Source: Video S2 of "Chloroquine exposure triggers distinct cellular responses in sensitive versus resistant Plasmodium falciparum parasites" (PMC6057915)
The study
The authors expose chloroquine-sensitive (3D7, HB3) and chloroquine-resistant (Dd2, FCB) strains of the malaria parasite, growing inside human red blood cells, to chloroquine, and compare how the cells respond using growth assays, live imaging and electron microscopy.

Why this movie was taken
It is one of four live recordings comparing a resistant strain (Dd2) and a sensitive strain (3D7), each with and without drug. This one shows a Dd2 parasite incubated with 500 nM chloroquine in Ringer's solution for 3 h at 37 °C; the untreated Dd2 control is a separate movie. Single panel, differential interference contrast (DIC) transmitted light, 63x water objective, no fluorescent marker. The paper says hemozoin crystals, formed from digested haemoglobin and stored in the parasite's digestive vacuole, appear as dark structures under light microscopy. 50 frames; frame interval and scale are not given, and no clock or scale bar is visible. The coloured strip at the left edge is not part of the sample.

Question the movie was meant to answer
How do the dark hemozoin crystals behave, and where is dark material located, in a resistant-strain parasite after chloroquine exposure?

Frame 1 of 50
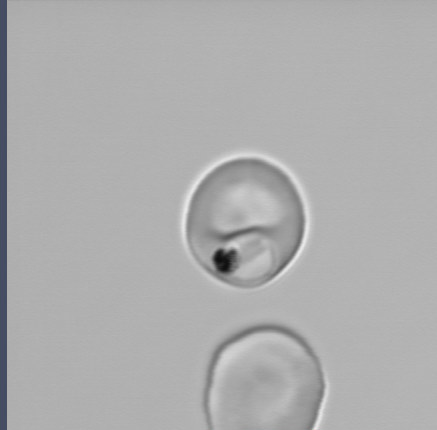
A trophozoite-like Plasmodium falciparum parasite is living inside a human red blood cell and has already digested a good deal of its host's haemoglobin. It occupies a rounded, paler body pressed against one side of the host cell, and a compact dark cluster of hemozoin sits at that body's edge. The neighbouring red cell contains no pigment and looks uninfected.

The parasite normally takes up haemoglobin and breaks it down in its acidic digestive vacuole, where the toxic haem released is crystallised into inert hemozoin. In healthy parasites these crystals typically tumble within the vacuole. Chloroquine accumulates there and blocks haem crystallisation; Dd2 carries a mutant transporter, PfCRT, that exports the drug from the vacuole. The movie therefore asks whether, after 3 h in 500 nM chloroquine, the crystals still move and stay confined.

At this moment the dark material forms one lobed clump, with no separate dark grains elsewhere in the parasite or in the host cytoplasm, and the host cell keeps a smooth, intact outline. The vacuole membrane is not resolved clearly enough to say whether the pale area beside the clump is vacuole lumen or parasite cytoplasm, and a single frame cannot show crystal motion.

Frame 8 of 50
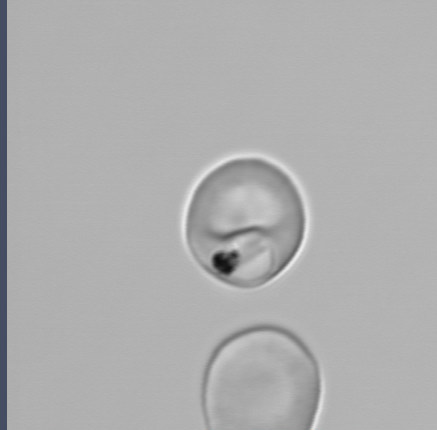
The hemozoin crystals are moving inside a confined space. From one frame to the next the clump rearranges: lobes appear and vanish, and pale gaps open between individual grains and close again, yet the whole cluster stays at the same edge of the parasite. The parasite body and host membrane hold still meanwhile, so the crystals themselves are moving rather than the cell drifting. The reshuffling has no consistent direction, which fits crystals jostling in a fluid-filled vacuole bounded by an intact membrane. A single fused aggregate turning over could change its outline, but it would not open and close gaps between grains. The densest part of the clump stays dark throughout, however, so some crystals there could be stuck together without showing it.

No dark grain has left the cluster for the parasite cytoplasm or the host cell. After 3 h of chloroquine, this Dd2 vacuole therefore probably still retains its crystals in a fluid lumen, as expected if mutant PfCRT limits drug build-up. What drives the motion, thermal agitation or a chemical process at the crystal surfaces, cannot be told here.

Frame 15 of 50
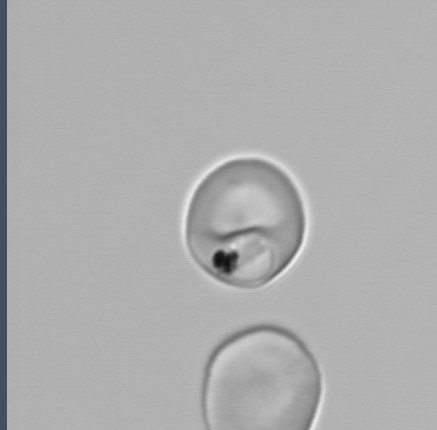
The hemozoin crystals keep tumbling without pause, so the vacuole contents remain fluid throughout this stretch. The heart-shaped cluster tightens, then shows a dense core with looser grains on the side facing the parasite's pale region, and by frame 15 is split into lobes by a deep notch. Crystals turning and passing over one another in depth would produce this; the changes reverse too readily for crystal growth or dissolution.

The cluster's territory does not spread. The crystals come close to the near tip of the pale, crescent-like region but never enter it, and its outline stays fixed. Along most of its straight edge a greyer strip of the parasite lies between it and the crystals. The crescent is therefore probably not open vacuole lumen but a separate part of the parasite, with the vacuole membrane lying close around the crystals. No dark material appears elsewhere in the parasite or host cell, so there is still no sign of leakage in this drug-exposed Dd2 parasite.

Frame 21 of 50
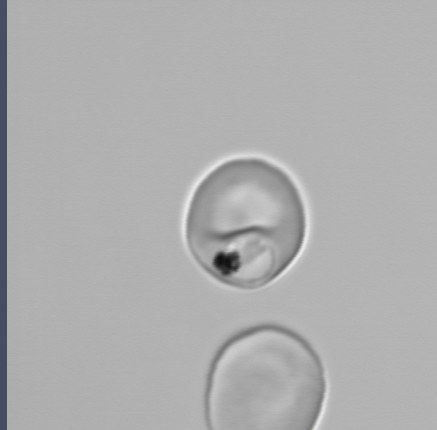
The hemozoin crystals are still tumbling within the same small compartment, so the vacuole of this drug-exposed Dd2 parasite stays fluid and keeps its crystals. The notch seen at frame 15 gives way to a pale gap on the side facing the parasite's pale region. Short grains then project toward the host's central fold, and by frame 21 the crystals have regrouped into a rounder, rough-edged clump. Because grains at the margin change most while the core stays dark, crystals probably overlap in depth there, hiding their individual movements.

No dark grain separates into the parasite cytoplasm or host cell. This confinement argues against gross rupture, but the vacuole could still leak soluble haem or protons, which DIC would not show.

The neighbouring red cell shifts and its outline flexes slightly, whereas the infected cell barely moves. Parasites are known to stiffen their host cells, but firmer attachment to the glass could also explain the difference.

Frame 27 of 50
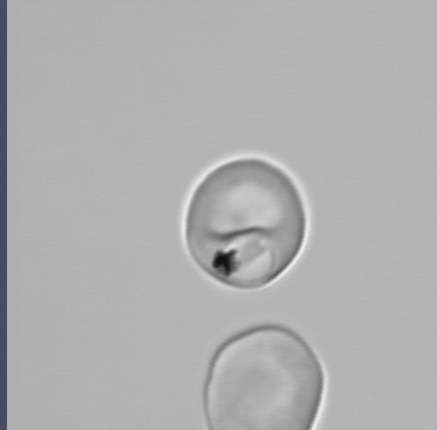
The hemozoin crystals go on turning over inside the vacuole, and the tumbling shows no sign of slowing. The rounded clump opens small pale gaps around frame 23, then grows a jagged edge facing the parasite's pale region, and by frame 27 is an angular, star-like cluster with a new notch on the side nearest the host membrane. Crystals on that outer side therefore move too, so the cluster is not simply a fixed mass with a few loose grains on its inner face.

The inner edge now looks soft and grey, probably because some crystals have tilted or moved out of focus. The cluster also looks slightly smaller than at frame 21, but crystals stacking in depth explain this better than loss, since no dark grain appears in the parasite cytoplasm or host cell.

Continued motion and confinement fit a fluid, crystal-retaining vacuole after chloroquine. They do not show that haemoglobin digestion, acidification or new haem crystallisation continue, and this cell alone cannot show that PfCRT-based resistance is the reason.

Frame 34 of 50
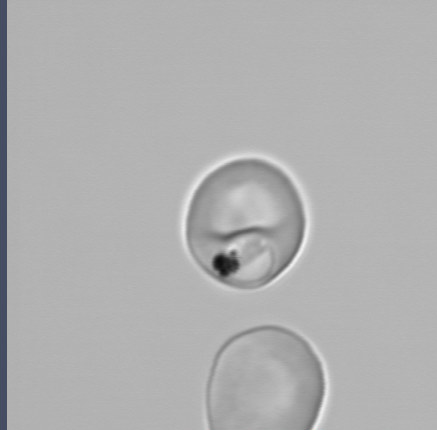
The hemozoin crystals are still tumbling in the same compartment, so the vacuole lumen of this drug-exposed Dd2 parasite stays fluid. The star-like cluster fills out into a rounder clump by frame 28. At frame 30 a rounded grain stands out toward the host's central fold, joined to the clump only by a narrow neck. The cluster loosens into grey lobes on its inner side at frame 31 and sends a slender arm toward the fold at frame 33. The cluster's return to a fuller outline supports the earlier reading that its smaller size at frame 27 came from crystals stacking or tilting, not from loss.

At frame 34 one small grain again stands almost apart, in nearly the same place as at frame 30 and where an arm of the cluster reached at frame 27. A spot that crystals keep reaching and leaving is probably part of the vacuole, so this is more likely a loosely spaced crystal than one that has escaped. The vacuole therefore seems slightly roomier than the dense clump, although its membrane is still not resolved. No dark material appears farther out in the parasite or host cytoplasm.

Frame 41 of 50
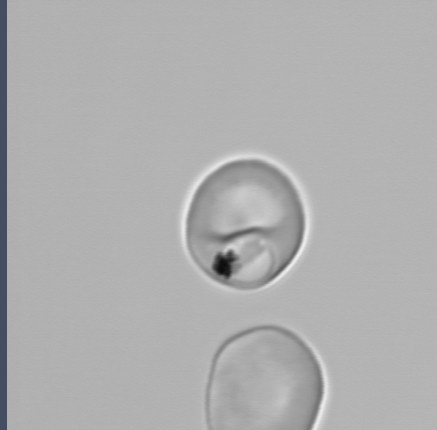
The hemozoin crystals keep tumbling, and the grain that stood almost apart at frame 34 did not escape. It appears to rejoin the cluster over the next two frames, which supports the reading that it was a loosely spaced crystal inside the vacuole. An arm then reaches toward the host's central fold at frame 37, the clump rounds up again by frame 40, and at frame 41 it opens into an angular, branched cluster.

Arms keep forming on the side facing the fold, so the vacuole probably has some free fluid space there, while the denser part near the host membrane may be where crystals stack deepest. The cluster as a whole now lies slightly closer to the host membrane than at the start, by about a tenth of its own width relative to the pale region; crystals settling, or the vacuole itself moving, could do this. A grey patch on the inner side at frame 41 is probably crystals tilted or out of focus; a similar patch came and went earlier, so it is weak evidence for dark material spreading into the cytoplasm.

The pale region keeps its outline and stays free of distinct grains, so the drug-exposed Dd2 vacuole still shows both motion and confinement.

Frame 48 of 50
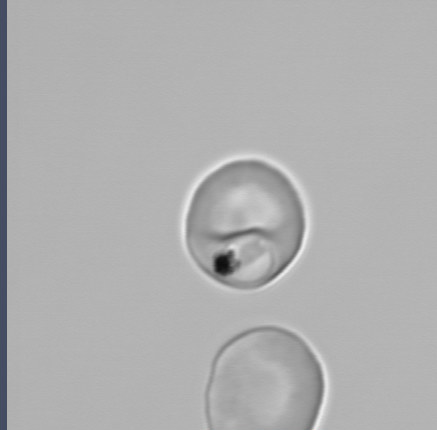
The hemozoin crystals are still tumbling within the vacuole almost at the movie's end, so neither their motion nor their confinement has visibly failed over the recording. The branched cluster rounds up at frame 42 and broadens into lobes at 43. By frame 45 a rim of grains encloses a small pale gap on the inner side, which opens into notches at 46. At frame 48 the crystals form a compact dark core with a few grains loosely attached toward the pale region.

The grey inner patch of frame 41 gives way to distinct dark grains around that gap, which supports tilted or out-of-focus crystals rather than pigment spreading into the cytoplasm. No dark material appears elsewhere in the parasite or host cell.

This Dd2 parasite thus keeps a fluid, crystal-retaining vacuole after chloroquine. Whether the drug slowed the tumbling at all needs the untreated Dd2 movie, and linking the outcome to resistance needs treated 3D7.

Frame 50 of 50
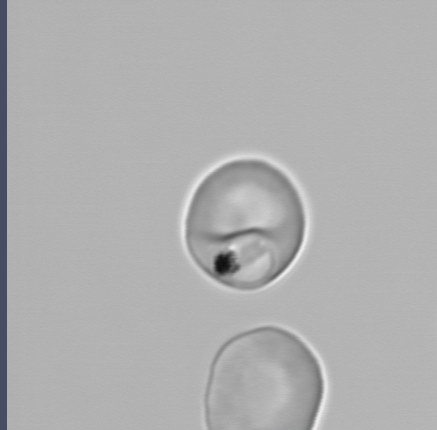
The hemozoin crystals are still rearranging in the last frames, so this drug-exposed Dd2 vacuole remains fluid to the end of the recording. The compact core of frame 48 opens into short branches with notches between them at frame 49, then at frame 50 becomes a rounder clump with a fringe of fine projections. These changes are again clearest on the side facing the parasite's pale region, where the crystals probably have most room to turn, while the dense core hardly alters.

The cluster covers slightly less area in these closing frames than through most of the movie. Crystals stacking in depth or a small change of focus would explain this more simply than loss of pigment, because no separate dark grain is visible elsewhere in the parasite or in the host cytoplasm, and the pale region keeps its outline. Across the movie, then, the crystals keep moving and the dark material stays in one compartment.

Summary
A Dd2 parasite inside a red blood cell takes up haemoglobin, digests it in its acidic vacuole and crystallises the toxic haem as hemozoin. In other work, chloroquine blocks that crystallisation, and mutant PfCRT such as Dd2's exports the drug from the vacuole [PMC8794586]. This parasite, given 500 nM chloroquine for 3 h, keeps its hemozoin in one compartment at the edge of its body throughout. The crystals rearrange from the first frames and do not slow: they form a notched cluster at frame 15, a star-like one at 27, branches at 41 and a rounder, fringed clump at 50. The rearrangements reverse, so the crystals are probably turning in fluid within an intact membrane, although the membrane itself is not resolved. The only lasting change of place is a shift of the cluster toward the host membrane by about a tenth of its width. A grain stood almost apart at frames 30 and 34, in nearly the same spot, and the second appeared to rejoin within two frames. The parasite body and host cell barely move. With no frame interval given, the tumbling has no measurable speed.

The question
The movie clearly answers the question for this one cell: after chloroquine, the hemozoin crystals still move, and distinct dark material stays in one vacuole-like compartment. Frames 1, 15, 27, 41 and 50 show different crystal arrangements at the same site; frames 30 and 34 and those just after are the closest test of confinement. The grey inner patches at frames 27 and 41 were probably tilted or out-of-focus crystals. DIC would miss soluble haem or very fine pigment outside the vacuole, and motion does not prove that the vacuole still digests haemoglobin.

The companion movies put this in context, with one parasite each. In treated 3D7 the main clump is compact and changes less than half as much from frame to frame, and several separate dark bodies sit and shift elsewhere in the parasite; this Dd2 parasite shows neither. In untreated Dd2, however, the crystals fill a larger, looser area and reshuffle almost completely between frames, whereas here a dense core persists and arrangements are partly remembered for several frames. Chloroquine may therefore have slowed or packed the crystals even in the resistant strain, but parasite age, crystal number or recording rate could also explain the difference. Linking it to the drug or to resistance needs more cells.

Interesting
First, the parasite keeps a pale, crescent-like region with one nearly straight edge, partly separated from the crystals by a greyer strip, and the crystals never enter it. It could be a separate vacuole, a pocket of host cytoplasm enclosed by the parasite, or another organelle. I am confident it persists but unsure what it is. Membrane and acidic-compartment dyes, or serial electron microscopy of the same cell, could identify it.

Second, the crystals change more from frame to frame on the side facing that region than on the side nearest the host membrane, while the core stays dark. The vacuole may have more free fluid there, or some crystals may be stuck together or to the membrane. In untreated Dd2 no such lasting core appears. Overlap in depth could mimic one, so my confidence is moderate. Fast three-dimensional imaging with crystal tracking would test it.

Third, the infected cell holds its outline and internal fold while its uninfected-looking neighbour shifts and flexes slightly. Parasite-induced stiffening is possible, but stronger attachment to the glass is equally plausible for the shift: in the untreated 3D7 movie it is the infected cell that drifts while its neighbours stay put. Confidence is low. Flicker measurements on many matched, unattached cells would separate these.

